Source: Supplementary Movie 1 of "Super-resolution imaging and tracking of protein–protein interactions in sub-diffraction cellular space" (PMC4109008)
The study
The authors combine bimolecular fluorescence complementation (a fluorescent protein split into two non-fluorescent halves, which can refold when two partner proteins bring them together) with photoactivated localization microscopy, to image and track interacting protein pairs in Escherichia coli.

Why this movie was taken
It is part of testing the probe. E. coli express the two halves of mEos3.2 (probably split at site 164E), each fused to a leucine zipper; the zippers bind each other. Intact mEos3.2 is a green fluorescent protein that 405 nm light converts to a red form. Here 405 nm laser pulses are given and a 561 nm laser excites the red form, so the grey-scale signal should report red-form mEos3.2. Single panel, with no printed clock, scale bar or pulse marker. The movie is sped up 2-fold and played at 20 fps, which implies about 0.1 s per frame. The timing of the pulses is not stated, nor is whether the cells are live or fixed.

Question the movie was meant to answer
How does the red fluorescence of cells carrying the reassembled split protein behave when 405 nm pulses are applied?

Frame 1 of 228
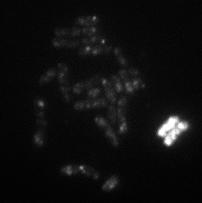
These *E. coli* make two halves of mEos3.2, each carried on a leucine zipper. In this design the zippers coil around each other and hold the halves together long enough for them to refold into one β-barrel, inside which the chromophore can mature; neither half alone should fluoresce. In intact mEos3.2, 405 nm light cleaves the backbone beside the chromophore's histidine and extends its conjugation, irreversibly turning the green form red, and 561 nm light then excites the red form until it bleaches. The pulses test whether the rebuilt barrel keeps that photochemistry, so that each zipper pair can be switched on and detected.

At the start, most cells hold little red signal: dim rods, single or packed side by side, with a few brighter puncta, some near cell ends. The puncta may be single red molecules or small groups, while the haze is probably autofluorescence plus a few molecules already converted by stray light or an earlier pulse. One compact group of cells is already saturating. It could contain far more complex or more converted protein, or be damaged, autofluorescent cells; its response to 405 nm light should help distinguish these. One frame cannot show whether a pulse has already been given.

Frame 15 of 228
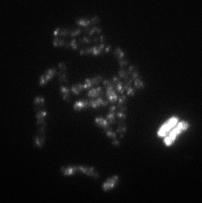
A reserve of complete but still-green complexes has probably just been converted: after over a second of low, flickering signal, nearly all the dim cells brighten together within about 0.2 s, including well-separated ones. Synthesis, refolding and chromophore maturation take minutes or longer, so this shared step best fits a 405 nm pulse, though none is marked and light leaking from the pulse could add to a single frame. Whether the gain outlasts this frame will help tell.

Before the step, puncta appeared and vanished in different places over a few frames, which supports sparse red molecules that blink, bleach or move, over a steadier haze. Their compactness argues against fast cytoplasmic diffusion, which would smear each molecule along the rod in 0.1 s; the cells may be fixed.

The saturated cells also look fuller, their patchy interiors filling in. That favours abundant convertible protein over autofluorescence alone, but clipping hides the size of their response.

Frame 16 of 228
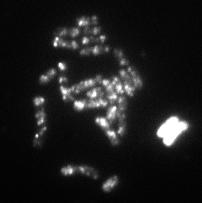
The cells are still gaining red-form mEos3.2: the rise outlasts the previous frame and steepens, so leakage of pulse light into one frame cannot explain it all. The pulse may still be on, or this frame may simply catch more of it. The gain is uneven, strong at some cell ends and in the packed cells but slight in a few short rods, and much of it appears as new compact spots. That fits chance conversion of individual complexes better than a general 405 nm-excited glow, although 405 nm light can also return red molecules from dark states. The brightest patches probably hold several red molecules, perhaps where complex is concentrated near cell ends.

Some earlier spots have faded meanwhile, as at one cell end in the upper group, so loss or movement continues beneath the net gain.

The saturated cells also emit more, their glow now bridging the gap between them, which strengthens the case that they contain abundant convertible protein.

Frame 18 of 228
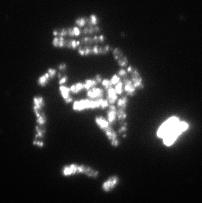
Conversion is still outpacing loss, with the red-form pool growing for at least 0.3 s since the step began. This suggests that the 405 nm light is still on or has been repeated, and that many complexes had remained green. The clearest case is a rod in the central pack: first only one end is intense, then the other end brightens, and within 0.2 s nearly its whole length saturates. The complex is therefore spread along this cell, as expected for a zipper pair with no targeting signal, which weakens my suggestion that it concentrates near cell ends, though clipping could hide a gradient.

The central cells gain the most light, but the upper group grows by about as large a fraction of its own signal, so conversion probably proceeds at a similar rate in both and the pack simply starts with more complex or more 561 nm light. Because even touching cells differ, complex content probably varies between them; uneven illumination could add to the regional difference.

Losses continue: the bright end of one small cell nearly disappears while the rod beside it brightens, consistent with bleaching, blinking or movement of red molecules.

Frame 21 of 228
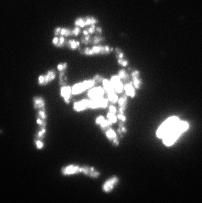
The red-form pool is still growing, about 0.6 s after the step began, now throughout the field. Green complexes are probably still being converted faster than red ones bleach or go dark. The central pack looks most changed because more of it reaches saturation, yet the upper group gains as much over these 0.3 s, by about a third, and clipping hides part of the pack's gain. One central rod shows both gain and loss: parts of it dim at first, then over about 0.2 s separate bright patches merge and most of the cell saturates. With several neighbours filling too, complex spread through the cytoplasm looks general in these rich cells, although clipping and blur help merge the patches.

A faint cell end touching saturated rods stays dim. Such close neighbours should receive similar 405 nm light, which favours differing complex content over uneven illumination.

The long isolated rod exchanges one set of spots for another and still ends about a fifth brighter, so new conversion exceeds loss there too. Cell outlines stay put while spots reshuffle, consistent with molecules switching on and off, though movement within cells remains possible.

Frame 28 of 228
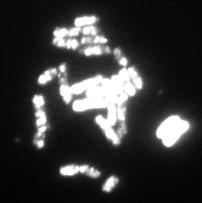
Conversion still outruns loss about 1.3 s after the step began, and the net gain that can still be seen is largest in the upper group, because much of the central pack is now clipped. In the upper group, the topmost rod fills from separate patches to near-saturation along its length, and its neighbours gain at least as much, some by more than half. Such a long rise probably needs sustained or repeated 405 nm light, with many complexes still green, though red molecules returning from dark states could contribute.

In the central pack, the slanting lower rod goes from patches to a continuous glow, again placing complex throughout the cell. The faint end I cited as poor in complex has now brightened after flickering, so it was weak evidence for differing content. The dim cell beside the slanting rod is a better example.

Loss remains visible where molecules are fewer: the small rod left of the pack brightens and then partly fades within about 0.3 s, and the short isolated rod shows little net gain. The glow spilling from the pack keeps rising, so its cells are still gaining behind the clipping.

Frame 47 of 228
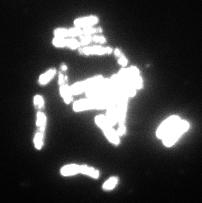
The red-form pool is still growing about 3 s after the step, and the gain has spread to the cells that lagged. Green complexes are probably still being converted under sustained or repeated 405 nm light, with conversion outpacing loss even where red molecules were sparse. The short isolated rod goes from mottled to nearly saturated within about 0.6 s and stays so, and the curved rod beside it fills along its length. Nearly every cell therefore seems to contain rebuilt, convertible mEos3.2.

The dim cell beside the slanting rod, my example of low complex content, has now filled too; it probably holds less complex than its neighbours, or converts later, rather than lacking it.

Growth is not smooth. Middle rods of the upper group brighten, dim again and then recover, and the small cell linking that group to the pack fills, then partly fades at its upper end. Bleaching or dark-state entry thus continues beneath the gain. In the central pack, clipping now hides both processes.

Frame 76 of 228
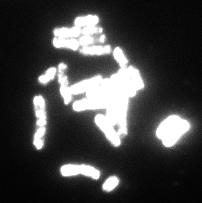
The red-form pool levels off about 5 s after the step, then begins to fall in the last 0.1 s. Glow spilling out of the clipped central pack also stops rising, so the plateau is not just clipping: in rich cells as in sparse ones, new conversion roughly balances bleaching and dark-state entry, probably because the green reserve is running down or less 405 nm light is arriving. The plateau alone cannot separate these.

The balance shows as fluctuation within fixed outlines. The rod left of the central pack fills from its patchy upper half to near-saturation over about 1.5 s, then turns patchy again. The long isolated rod closes its gaps and then regains mottling, while the small cell linking the upper group to the pack fills along its length.

In the final frame nearly every unclipped cell dips together and the glow around the pack drops by about a tenth. Although small, this shared fall is far larger than the flicker before it, so it probably marks a change in the light reaching all cells rather than chance losses in a few.

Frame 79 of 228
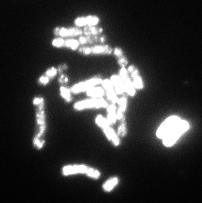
The red-form pool is now collapsing. Within 0.3 s dimming spreads through nearly every unclipped cell, including well-separated ones, which best fits the end of the 405 nm light. A dwindling green reserve should fade more gradually, so the plateau was probably held up by continuing conversion. With that supply cut, 561 nm light keeps bleaching red molecules or driving them into dark states, from which 405 nm light may also have been rescuing them. The fall continues frame after frame, so it is not just a pulse-excited glow switching off.

Sparse cells show it first, as the long isolated rod and the small linking cell turn patchy, but rich cells are falling too: the glow around the central pack loses almost half its gain within about 0.4 s while the pack resolves into separate rods. Clipping therefore only delays what can be seen inside them. The patchy rod beside the pack keeps a bright lower part while its upper part breaks into a few spots, so it may be two cells end to end.

The saturated group's interiors stay clipped, but its surrounding glow weakens by about a sixth, more slowly than elsewhere. It too probably loses red mEos3.2, perhaps from a larger store.

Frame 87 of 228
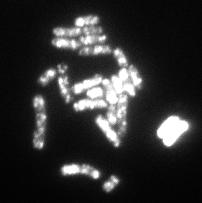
Red-form mEos3.2 is still being lost faster than it is replaced, and the loss is now visible inside the richer cells as they drop out of clipping. Over 0.8 s the short isolated rod breaks from near-saturation into a few patches, the topmost rod keeps only one bright half, and more rods in the central pack separate, with the lower ones turning mottled. This continued fall supports the 405 nm light having ended or weakened, leaving 561 nm excitation to bleach red molecules or send them into dark states.

The fall is not uniform: a right-hand rod in the upper group regains bright patches, probably from molecules returning from dark states or from residual conversion. The rod beside the pack turns patchy along its length, yet its lower part stays over one and a half times as bright as its upper part, so the suggestion of two cells with different complex content still stands.

The saturated group shrinks at its margins and its surrounding glow weakens further, by more than a quarter, so it is losing signal too, behind clipping.

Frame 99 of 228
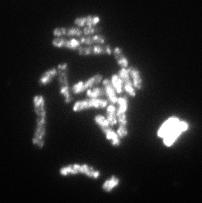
The red-form pool keeps shrinking, but over these 1.2 s more gradually than in the initial collapse. A slowing decline is expected when 561 nm light removes a fraction of a diminishing pool while a few molecules return from dark states or are newly converted. Loss now shows clearly in rich cells: in the central pack, the upper left rod dims along its right half, the short rod below it falls out of saturation, and dark gaps separate more neighbours. Most of the upper group fades to speckle.

Replacement persists locally. The short isolated rod partly refills, and the dim cell beside the slanting rod brightens, so that cell's earlier dimness was not a fixed trait. The curved rod loses its saturated half while its other half dims and then refills to about where it began. In the long isolated rod, a pair of bright spots appears and is gone within about 0.2 s, leaving a weaker, smoother glow: the spots fit brief emission from one or a few molecules, the glow many dim molecules or autofluorescence.

The saturated group is still clipped inside, but the glow around it falls by a third. Steady autofluorescence would not fall this way, so much of its light probably comes from converted mEos3.2.

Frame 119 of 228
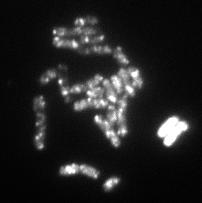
The red-form pool keeps draining at a steady pace, in rich and sparse cells alike. Over about 2 s the central pack loses about a fifth of its brightness, and its rods go from nearly continuous, partly saturated glow to speckle. As 561 nm light leaves fewer molecules emitting, chance differences in where they sit and which are bright no longer average out, so each cell looks grainy.

Some molecules still switch on: compact spots come and go in the faded rod beside the pack and in the long isolated rod, through dark-state return or residual conversion. The upper left rod of the pack refilled its right half before breaking up, so the dimming I cited there was a fluctuation.

The saturated group now shows a dark seam between its rods. Its bridging glow rose during the presumed pulse and has since receded, favouring very abundant convertible mEos3.2 over steady autofluorescence, though its interiors remain clipped.

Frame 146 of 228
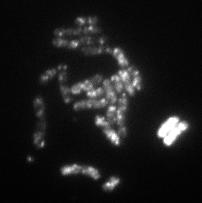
The red-form pool is still draining: over 2.7 s the signal above the starting level falls by more than a third, most in the upper group and the long isolated rod, while the central pack dims and keeps reshuffling its spots. The fractional loss has hardly changed since the collapse ended, with a time constant of about 6 s, so steady first-order bleaching or dark-state entry under 561 nm light can explain the tail; dark-state return or residual conversion probably slows it but does not balance it. The cell linking the upper group to the pack illustrates the replacement, changing its spots repeatedly and ending slightly brighter, and the slanting rod keeps a strong signal.

In the saturated group, the seam now separates the rods along their length and one end drops out of clipping. That further supports a real decline of abundant red mEos3.2, though bleaching autofluorescence could contribute.

A compact spot appears outside the cells, just beyond the end of the long isolated rod, and holds one position for about 1.7 s while it dims and rebrightens. It is probably one or a few blinking molecules stuck to the surface, perhaps released from a broken cell, though a contaminant is possible.

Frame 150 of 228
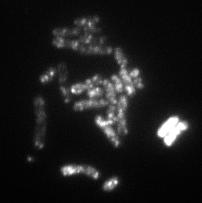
The red-form pool shows no clear net change over these 0.4 s; what changes is which molecules are emitting. The linking cell loses its bright patches progressively and the lower end of the slanting rod drops out of saturation, while the faded rod beside the pack nearly goes dark in its upper half. Against this, a bright spot returns at the left end of the pack's upper left rod. Bleaching and dark-state entry probably continue as before: at the pace of the tail, 0.4 s would remove too little to stand out from the flicker, so a true balance with replacement is not shown. Total signal slips for 0.3 s and edges up in the last frame, but only about two thirds of the cells share that rise, so it may be chance.

The linking cell's earlier gain was therefore a fluctuation, not a sign of sustained replacement.

Spots differ in lifetime: some last one frame, but one near the right side of the pack stays put for about 0.4 s. Such persistence in place suggests immobile emitters, again favouring fixed cells or bound protein over freely diffusing complex, although successive molecules could light up at the same place. The saturated group looks unchanged.

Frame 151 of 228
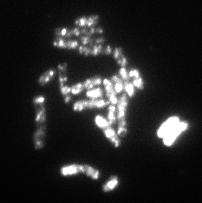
The cells respond to what is probably a second 405 nm pulse: within one frame, about 0.1 s, red-form mEos3.2 signal jumps in nearly every cell, including well-separated ones, about 13.6 s after the first step. The slow tail therefore did not mean that the convertible pool was spent, which weakens my suggestion that an exhausted green reserve caused the plateau. Some of the gain may instead be red molecules that 405 nm light returns from dark states.

The gain is patchy: the faded rod beside the pack regains spots, the long isolated rod lights up at its upper end, and the short central rod saturates, while the small rod left of the pack gains only about a third. That argues against a uniform pulse-excited glow, though one frame cannot exclude some leakage. The saturated group's seam closes again, a second response favouring abundant convertible protein.

The spot outside the cells vanishes in one step, as a single emitter bleaching or going dark would.

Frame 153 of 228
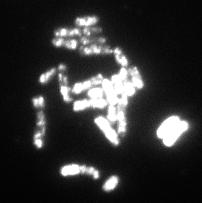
The red-form pool keeps growing for 0.2 s beyond the jump, so pulse light leaking into one frame cannot explain the response; 405 nm light is probably still on, or further pulses are arriving. Most of the central pack approaches saturation: the slanting rod fills along its whole length within 0.1 s, and the lower left rod goes from patches to nearly continuous glow. Many rebuilt barrels thus remained switchable, whether still green or in red dark states.

The pack again leads, while the upper group and long isolated rod lag, as after the first step. That repeat suggests a lasting difference in complex content or illumination rather than chance. The rod beside the pack brightens mainly in its lower part, as before, so the brightness difference along it recurs after a second activation, as two cells with different complex content would show.

The small rod left of the pack now gains strongly too, so its weaker first response was probably chance. Loss continues: the pack's right-hand rod dims at its upper end and the curved rod's right half stays patchy.

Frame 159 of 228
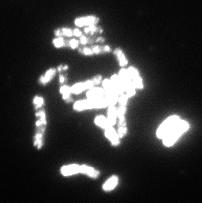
The red-form pool is still growing about 0.8 s after the second jump, so 405 nm light is probably still arriving and switching on barrels faster than 561 nm excitation removes them. Nearly the whole central pack merges into one clipped mass. The curved rod's patchy right half fills within 0.3 s, as does the small rod left of the pack, and both largely stay filled. The dim end of the pack's right-hand rod also recovers, so the loss I cited there was a fluctuation.

The curved and short isolated rods reach saturation sooner than after the first step, perhaps because more red molecules, emitting or dark, remained from it, or because this pulse is stronger.

In the upper group, one rod concentrates its gain into two bright spots that stay put for about 0.3 s, consistent with immobile molecules or small clusters. Loss continues: the slanting rod, continuous at first, becomes notched, and the upper part of the rod beside the pack still shows only changing spots.

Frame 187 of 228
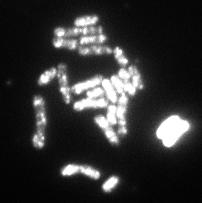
Red-form mEos3.2 rises to a second plateau over about 2 s, then collapses within the last 0.5 s, probably because the 405 nm light has ended again. The lagging upper group and long isolated rod fill during the rise. The fall then appears in nearly every unclipped cell at once, and the clipped central pack breaks into separate rods. This phase lasted only about 3 s, against roughly 6 s for the first, so the switching seems to follow the light rather than a fixed timetable in the cells.

So steep a drop in rich cells, far faster than the earlier slow tail, suggests that much of the signal was short-lived: red molecules that 405 nm light kept returning from dark states, or that bleach quickly. Some 405 nm-excited glow could contribute.

The rod beside the pack stayed sparse in its upper part while its lower part saturated, strengthening the two-cell idea, though uneven complex content remains possible. The saturated group stays clipped, but the glow around it climbed as high as in the first phase and has now lost about a quarter, so it follows the same cycle, with a slower fall.

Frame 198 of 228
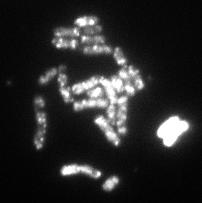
The red-form pool keeps draining for another 1.1 s, and the loss now cuts into the rich cells at different times. The pack's upper left rod falls from near-saturation to mottled within about 0.2 s, while the rod at the pack's lower left holds for about 0.6 s before it breaks up. Such staggering need not mean different photochemistry: a cell with more red mEos3.2 must lose more before it drops below clipping. The short isolated rod turns patchy over roughly 0.6 s, similar to its fall after the first plateau, so 561 nm light probably removes or darkens red molecules in much the same way in both rounds.

Replacement continues locally, probably through dark-state return or residual conversion. The upper left rod partly refills, the slanting rod loses its notch, and the curved rod becomes mottled before one half brightens again, while the small rod left of the pack fades overall. The saturated group stays clipped inside but shrinks at its margins, and the glow around it falls by more than a third, so its red mEos3.2 is draining as well.

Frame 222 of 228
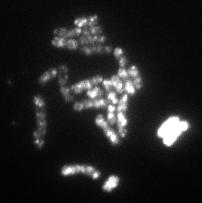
The red-form pool first drains through a second slow tail, then gains again in a small shared step. For about 1.3 s the cells fade gradually, as 561 nm light bleaches or darkens red mEos3.2 faster than it is replaced. About 6 s after the second jump, total signal in the cells then rises by roughly an eighth within 0.2 s, in most cells at once, including the topmost rod, the curved rod and the edge of the saturated group. A shared gain this quick probably means that activating light has returned, but weaker than before, switching on complexes still green or red molecules in dark states. Cell-free areas also brighten slightly in the same frames and stay so, which supports a change in the light reaching the sample; stronger 561 nm light could contribute, though the patchy gain argues against it as the whole cause.

This gain does not build to a plateau: over the next second the cells fall back below the level before it. The upper group fades to speckle and the central pack's glow breaks into separate patches, while the short isolated rod ends slightly brighter than it began.

The rod beside the pack dims throughout but its lower part stays brighter, so the two-cell idea stands. The saturated group's seam has not clearly reopened.

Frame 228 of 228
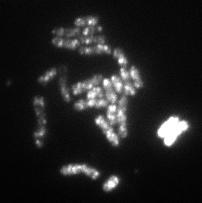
The red-form pool stays in a slow tail, with little net change over these last 0.6 s; mainly different molecules are emitting. In the rod beside the pack, a spot lights near the upper end for about 0.2 s, then goes out, leaving that half almost dark while the lower half keeps a weak glow. Even this sparse half therefore still holds some switchable complex, through dark-state return or residual conversion. The linking cell shifts its brightest patch from one end to the other, while the upper part of the pack's long vertical rod dims. Cell outlines stay put, and a faint spot outside the cells flickers in one place, as a surface-bound emitter would.

The movie thus shows two large, rapid, shared rises and a third small one, each followed by a decline, as expected if reassembled mEos3.2 keeps its response to 405 nm light. Without pulse markers or controls, it cannot separate new conversion from dark-state recovery, or prove that the zippers drive reassembly.

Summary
*E. coli* make two halves of mEos3.2 joined to zippers. By design, zipper binding brings the halves together to refold into one barrel, whose green chromophore 405 nm light converts to red; 561 nm light then excites and bleaches it. At about 0.1 s per frame, the cells first show sparse, flickering red signal. At about 1.4 s nearly all brighten together, far too fast for new maturation, which takes hours for mEos3.2 in *E. coli* (PMC12267110), and keep gaining to a plateau near 7.5 s. Signal then collapses within tenths of a second, in the central pack as well as in sparse cells, although clipping delays its appearance inside rich cells, and drains with a time constant near 6 s until 14.9 s. A second shared rise starts at 15.0 s, levels off, collapses by about 18.6 s and enters another tail. A third, small shared step at about 21.1 s raises the cells by roughly an eighth and fades within a second; the movie ends at 22.7 s, still above the starting level. Probably 405 nm light drives each rise by conversion and dark-state recovery, and bleaching or dark-state entry wins when it stops or is too weak. Spots turn over throughout, inside fixed cell outlines.

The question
The movie answers the question partly. Red signal rises abruptly and almost everywhere, keeps growing for seconds, then falls steeply before fading slowly; it does this twice, and a third, weaker gain follows. Frames 15–28, 151–159 and 212–213 show the rises, 76–79 and 182–187 the collapses, and 99–150 and 198–211 the tails. This is what photoconvertible, reassembled mEos3.2 should do, and the later rises show that the first round left switchable molecules. However, pulse timing is unmarked, so its link to the light is inferred. Clipping hides amplitudes, pulse-excited glow may contribute, and no unpaired-half or intact-protein control is shown, so zipper-dependent reassembly is not tested.

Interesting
Decline has two speeds: a collapse within tenths of a second, then a tail that loses a roughly constant fraction, with a time constant near 6 s. Red molecules may include a short-lived group that 405 nm light keeps rescuing from dark states, plus a slower one. Single mEos3.2 molecules are known to blink, with cycles of seconds (PMC7536177). I am moderately sure of the two speeds, less of the cause. Unclipped decay curves with and without weak 405 nm light, compared with intact mEos3.2, would test this.

Cells differ strongly: the saturated group far outshines its neighbours, and the central pack leads both large rises. The glow around the saturated group rises about fivefold and falls again in both rounds, so most of its light is probably convertible mEos3.2 rather than autofluorescence, although its fall is slower. Complex content probably varies, perhaps through plasmid number or expression, though uneven illumination remains possible. Imaging the green form before conversion, a zipper-free strain and the illumination profile would separate these.

Some spots stay put for 0.3–0.4 s or longer, whereas free cytoplasmic complex should blur. Cells may be fixed, or complexes bound or aggregated; repeated switching at one site is possible. I am unsure which. Faster single-molecule tracking in confirmed live and fixed cells would decide.

